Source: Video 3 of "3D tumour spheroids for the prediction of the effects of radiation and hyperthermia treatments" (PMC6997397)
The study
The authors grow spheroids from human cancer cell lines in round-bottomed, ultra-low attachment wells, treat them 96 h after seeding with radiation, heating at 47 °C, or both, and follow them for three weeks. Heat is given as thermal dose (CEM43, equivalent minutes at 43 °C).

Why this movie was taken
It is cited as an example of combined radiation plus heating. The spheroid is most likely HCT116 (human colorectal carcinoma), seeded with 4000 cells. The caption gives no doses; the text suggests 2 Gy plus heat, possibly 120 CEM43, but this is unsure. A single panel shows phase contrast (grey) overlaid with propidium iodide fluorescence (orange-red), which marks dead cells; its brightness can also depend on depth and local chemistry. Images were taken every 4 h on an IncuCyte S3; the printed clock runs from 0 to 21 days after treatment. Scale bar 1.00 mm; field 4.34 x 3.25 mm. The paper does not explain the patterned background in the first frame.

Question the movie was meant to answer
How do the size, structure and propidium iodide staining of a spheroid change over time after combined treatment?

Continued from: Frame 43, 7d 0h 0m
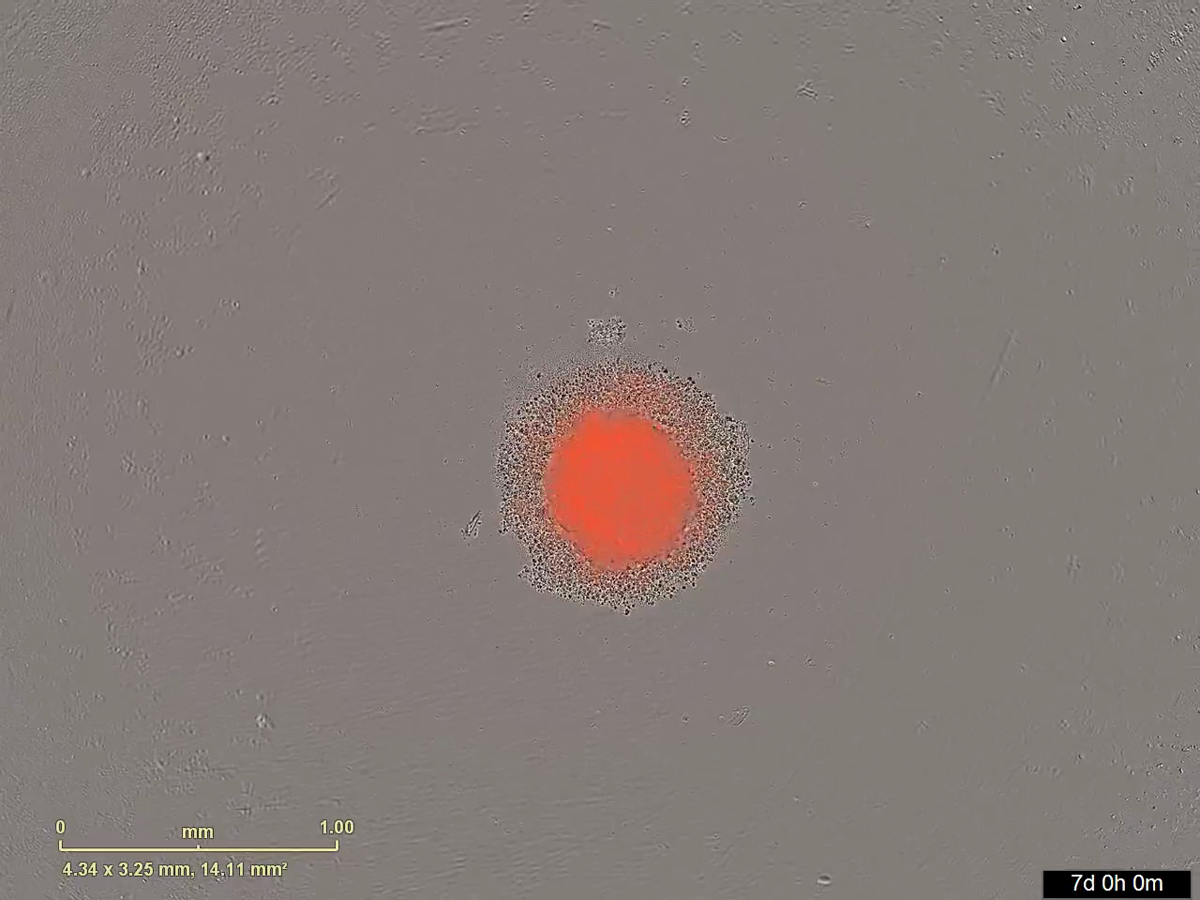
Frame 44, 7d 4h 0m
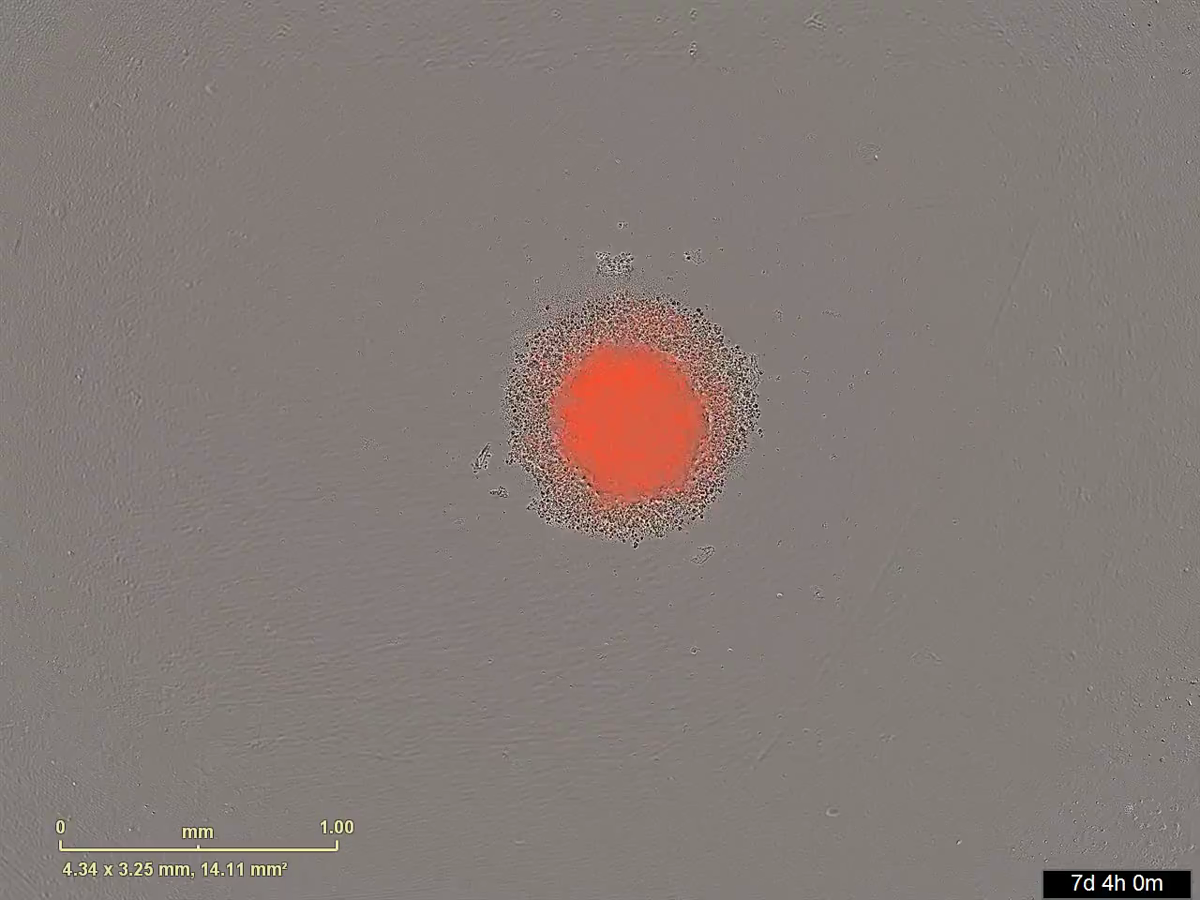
The spheroid keeps its size and structure over these four hours, so its slow loosening neither speeds up nor gives way to regrowth. The densely stained core stays near 0.55 mm and the outline near 0.9 mm, while small differences in the core's edge and collar speckling are too slight to count as new death or recovery.

The whole mass shifts about 0.25 mm, but its collar, the detached clump and the nearest fragments keep almost the same arrangement. Cells do not migrate together like this, so the plate was probably repositioned, perhaps during handling or a medium change, which the frames cannot confirm.

One loose fragment now lies nearer the rim and another small one appears beside it, probably carried by fluid or settling down the curved floor. The granular collar survives whatever disturbance occurred, so its weakly stained bodies are not simply free-floating: residual contacts, sticky debris or the well's curvature probably hold them in place. That retention says nothing about whether they are alive.

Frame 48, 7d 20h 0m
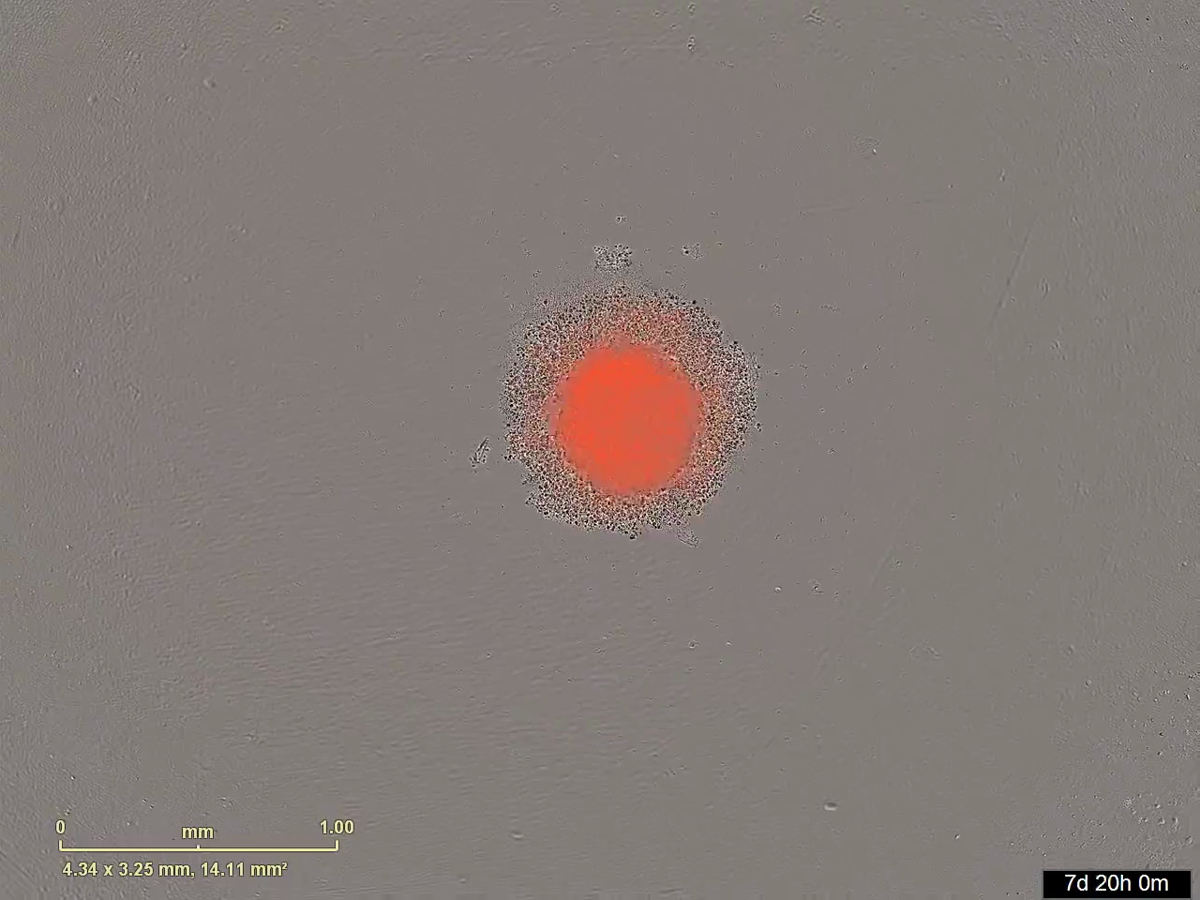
The spheroid's dead core is still being trimmed at its edge, with no sign of regrowth. The outline stays near 0.9 mm, while the densely stained core loses a blunt projection on the side opposite the detached clump and becomes rounder, its long axis falling from about 0.57 to 0.55 mm. The stained patch in the collar beside the clump also becomes more diffuse. Both changes fit dead cells loosening from the core into the thinner collar, or DNA loss dimming them in place. Collar staining neither spreads nor rises measurably overall, so it gives no clear support for loosening over DNA loss, and no sign of new deaths.

Two loose fragments reach the rim, the smaller within four hours and the other more gradually, while the elongated fragment beside the collar and the detached clump hold their distance. This supports settling down the curved well, with some pieces stuck in place. The spheroid can therefore gather debris, so a slightly wider or rougher rim would not by itself show that cells survive.

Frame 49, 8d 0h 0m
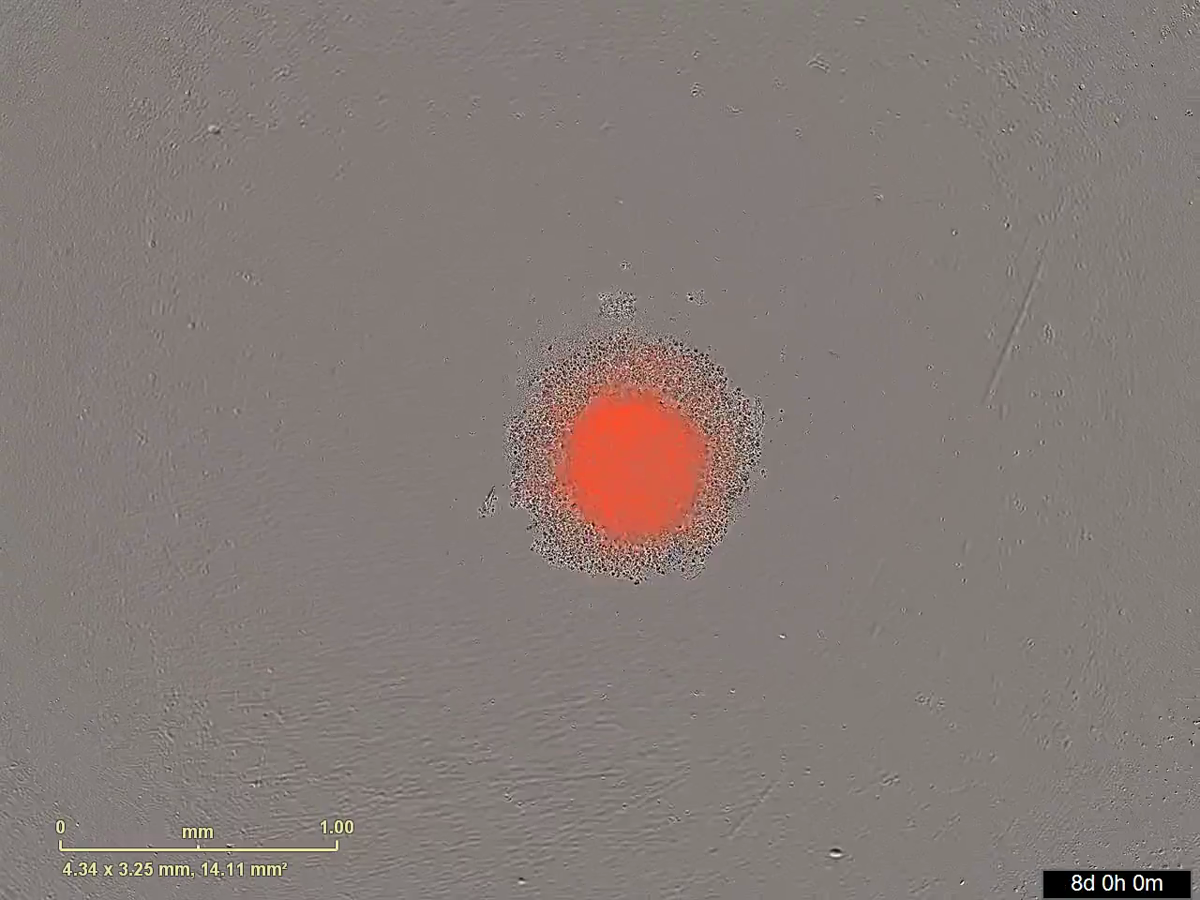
The spheroid is holding steady: its dead core neither loses nor gains ground over these four hours. The densely stained zone stays near 0.54 mm and the outline near 0.9 mm, and the slight differences in collar speckling are too small to show new death. The core's trimming is evidently slow, so no visible loss in one interval does not mean it has stopped, and there is still no sign of regrowth.

The whole mass is displaced by about 0.17 mm, but marks and debris on the well floor move with it, so the plate or field shifted rather than the cells. The loose fragment that had reached the rim opposite the detached clump now folds snugly against the collar, continuing the passive gathering of debris. The clump itself keeps its distance, probably because it is stuck to the floor, and the elongated fragment on the flank also stays apart. The collar again comes through with its irregular outline intact, consistent with weak residual contacts or sticky debris, which could persist among dead cells.

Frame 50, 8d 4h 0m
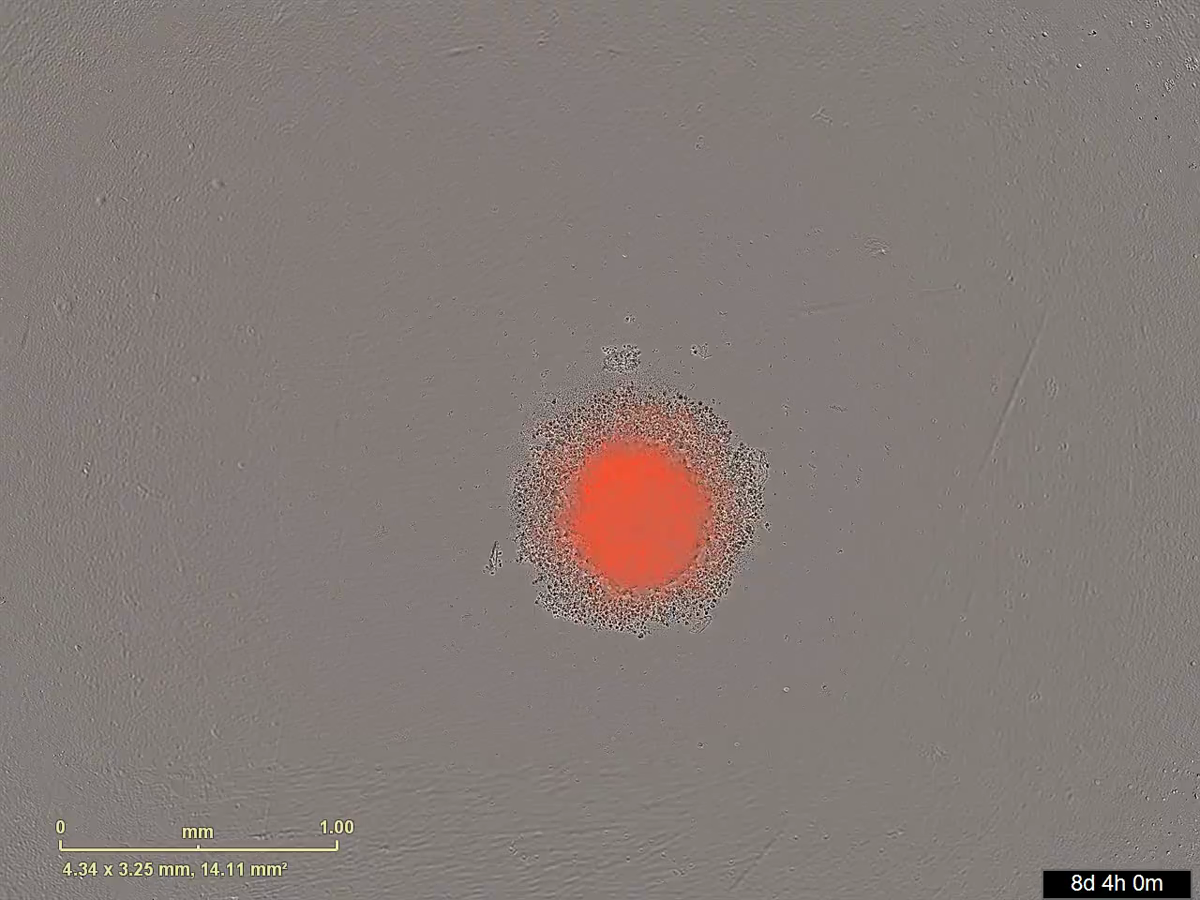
The spheroid is essentially unchanged: its dead core stays near 0.53 mm and its outline near 0.9 mm, so the slow loosening produces no clear loss over these four hours and there is still no regrowth. Propidium iodide does not increase in any part of the collar, so neither new death nor a fresh release of stained cells into it is evident. The collar is in somewhat sharper focus, which makes single stained bodies stand out without adding to them.

The whole mass shifts by about 0.2 mm, and a scratch and debris on the well floor shift with it, so this is again plate or field displacement rather than migration. The collar's notches and the detached clump's spacing survive. The side fragment pivots slightly without joining the rim, which fits a loosely tethered piece of debris. Residual contacts or stickiness therefore still hold the collar together, but the unchanged size cannot exclude a few dormant survivors.

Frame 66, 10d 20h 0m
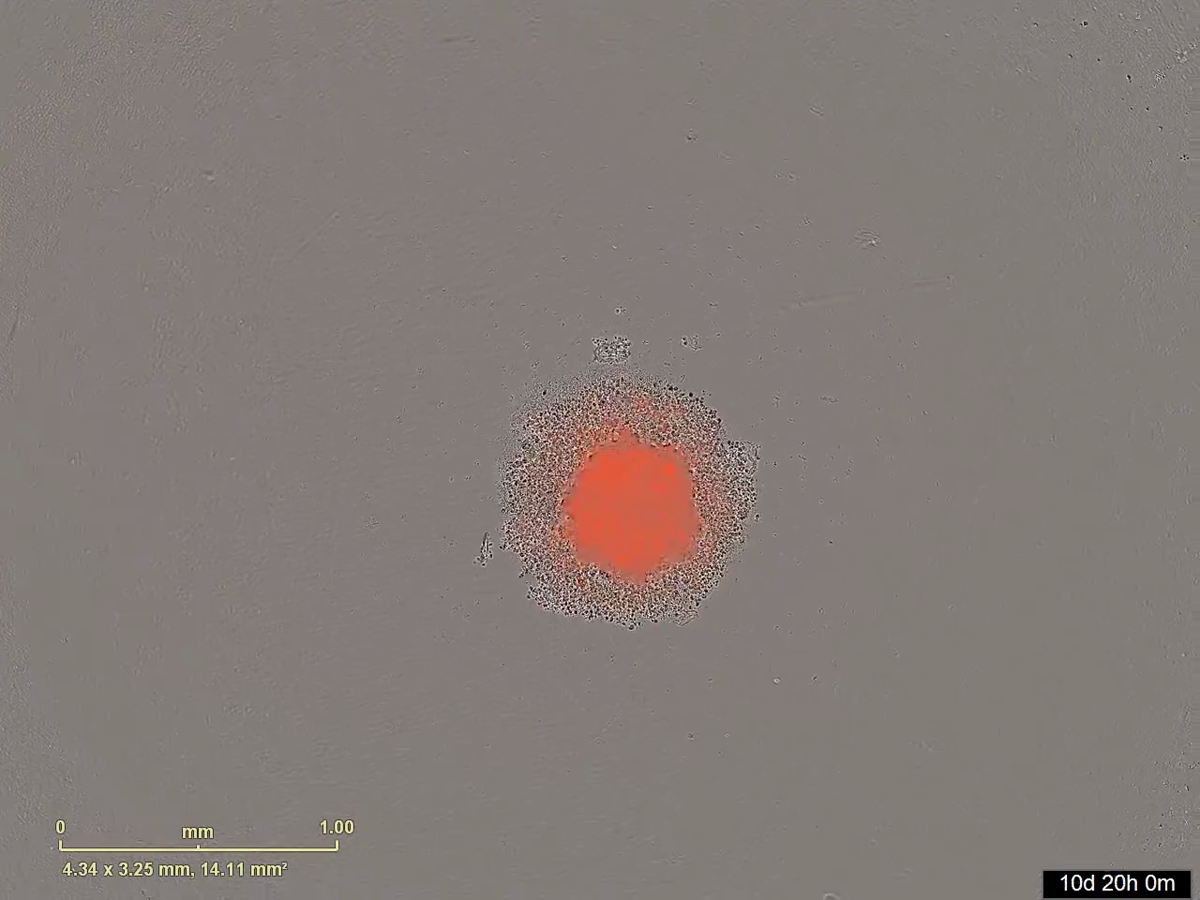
The spheroid's dead core is now being eroded unevenly, while its overall size still shows no regrowth. The densely stained mass shrinks from about 0.53 to 0.5 mm, losing roughly 0.03 to 0.04 mm along the axis toward the detached clump and across it, and its nearly round edge becomes angular. A shallow indentation appears on the far side from the clump by about 9 d 12 h, and by 10 d 20 h both flanks there have flattened, leaving a blunt point between them. Patchy loosening fits this shape best: cell groups still held by residual contacts or matrix would remain as corners while neighbours detach. Propidium iodide also falls in the core and in the adjoining collar, however, so DNA breakdown or another loss of dye signal is probably at work too.

Granular, weakly stained bodies now border these recesses. They could be shed dead cells, but unstained survivors multiplying against the core would look similar, so this margin is worth watching. The collar offers no support for sustained growth yet: its outline stays near 0.9 mm, its notches persist, and the stained patch beside the clump remains as speckle.

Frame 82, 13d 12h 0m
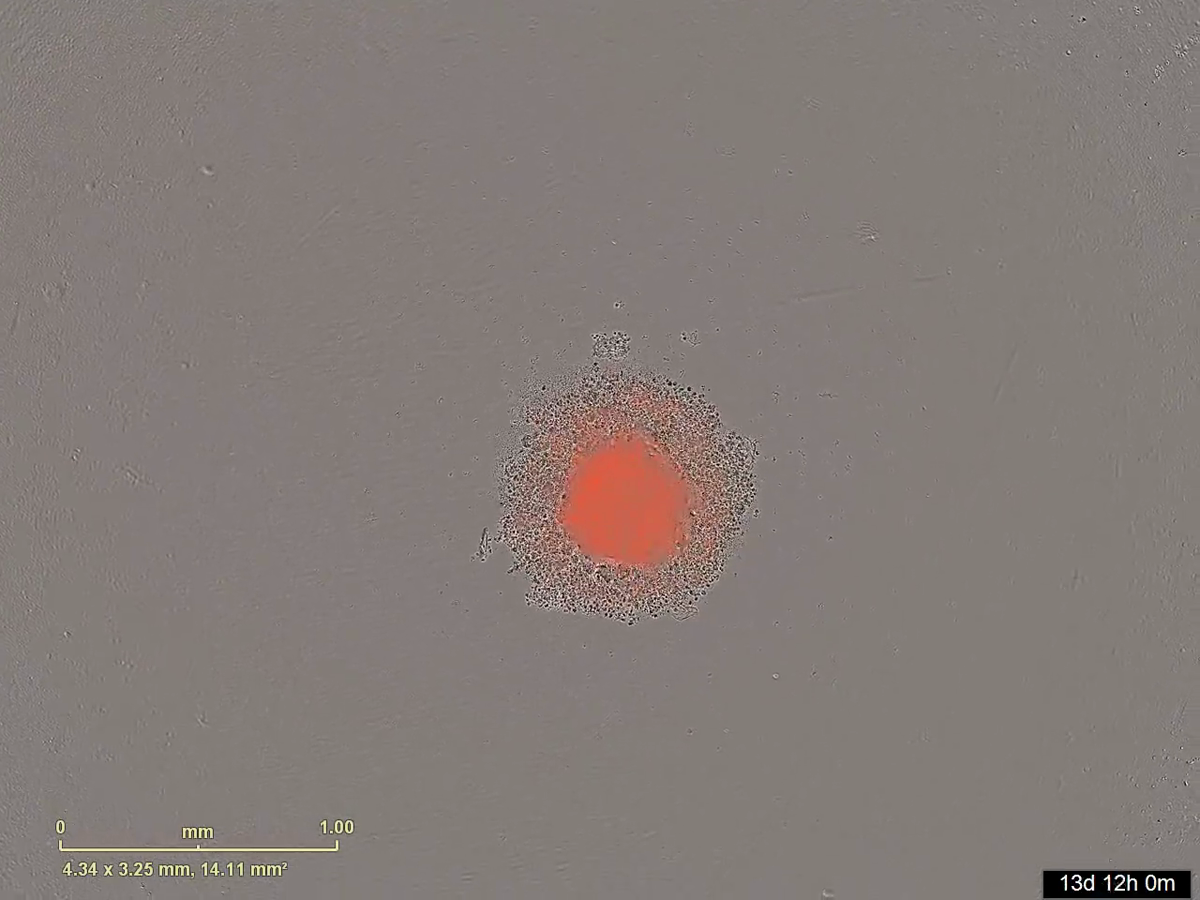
The spheroid's dead core keeps breaking down at its edge, and the blunt point left on the side away from the detached clump has now gone. That point persists until about 12 d 4 h, then frays and retreats. By 13 d 12 h the core ends in a nearly straight margin there and measures about 0.47 mm, down from roughly 0.5 mm. As the point retreats, stained speckle is left in the collar just beyond it, which fits dead cells loosening there. The collar as a whole gains no propidium iodide, though, and the spheroid's total signal drops by about a sixth, so gradual DNA breakdown or dye loss probably matters at least as much as shedding.

The margin I was watching shows no clear expanding colony. Rounded, mostly unstained bodies line the retreating edge, but they occupy space the core has vacated, and the outline stays near 0.9 mm with its notches intact. Regrowth is therefore still unsupported, although a few survivors among these bodies remain possible.

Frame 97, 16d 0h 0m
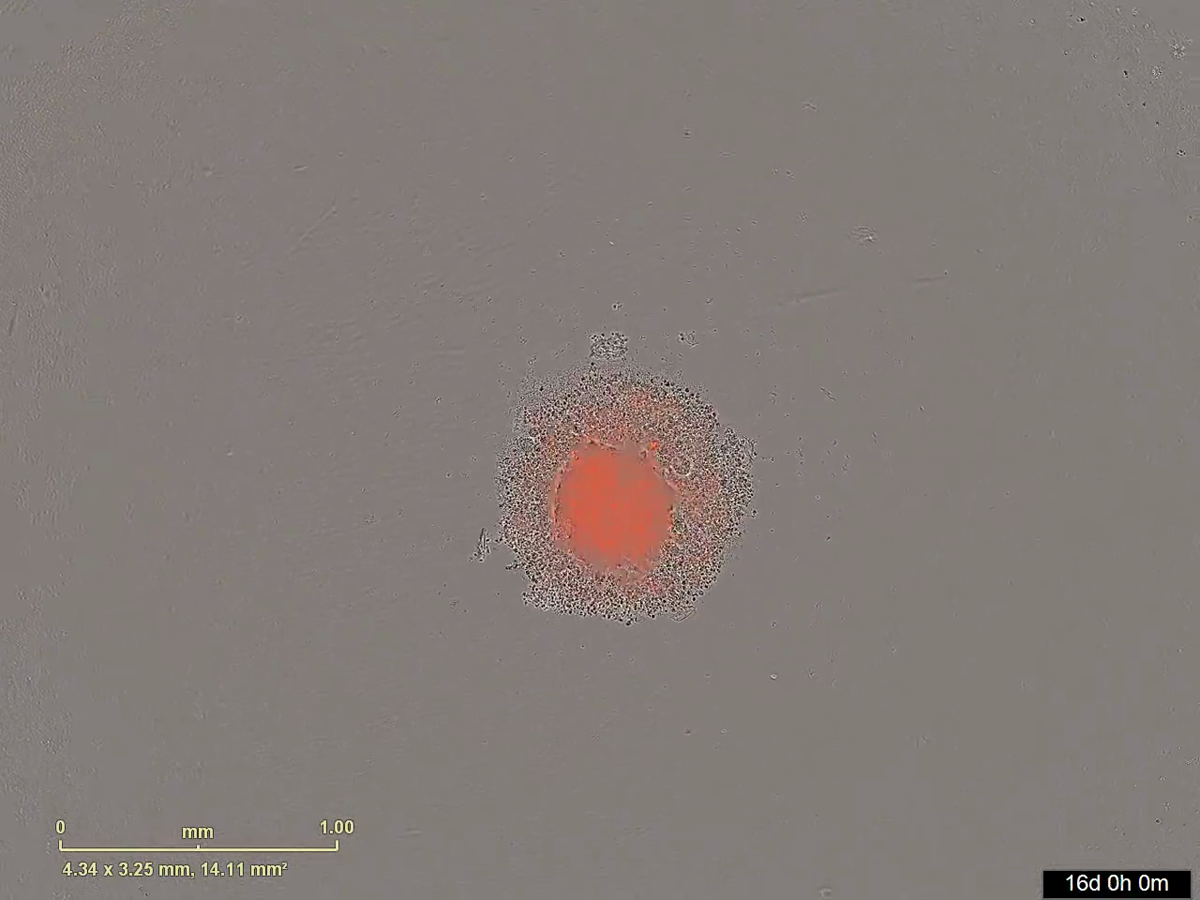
The spheroid's dead core continues to lose material without regrowth, now mainly on the side opposite the elongated fragment. A notch opens there by 14 d, and the core has become a smoother, rounder mass by 16 d, falling from about 0.47 to 0.44 mm. Its opposite edge advances very slightly into the collar, so the core has probably also shifted or settled as support beside it gave way; not all of the retreat is necessarily loss. Propidium iodide dims gradually in core and collar alike, fitting DNA breakdown or dye loss, while the stained speckle left where the core withdrew fits some shedding.

Near the notch, a rounded, mostly unstained body about 0.07 to 0.08 mm across is clear by 14 d 16 h and persists without obvious enlargement. It could be a fluid-filled space, a swollen remnant, a giant cell or a small surviving cluster, so it deserves watching. The outline stays near 0.9 mm with its notches preserved, which argues against substantial proliferation elsewhere.

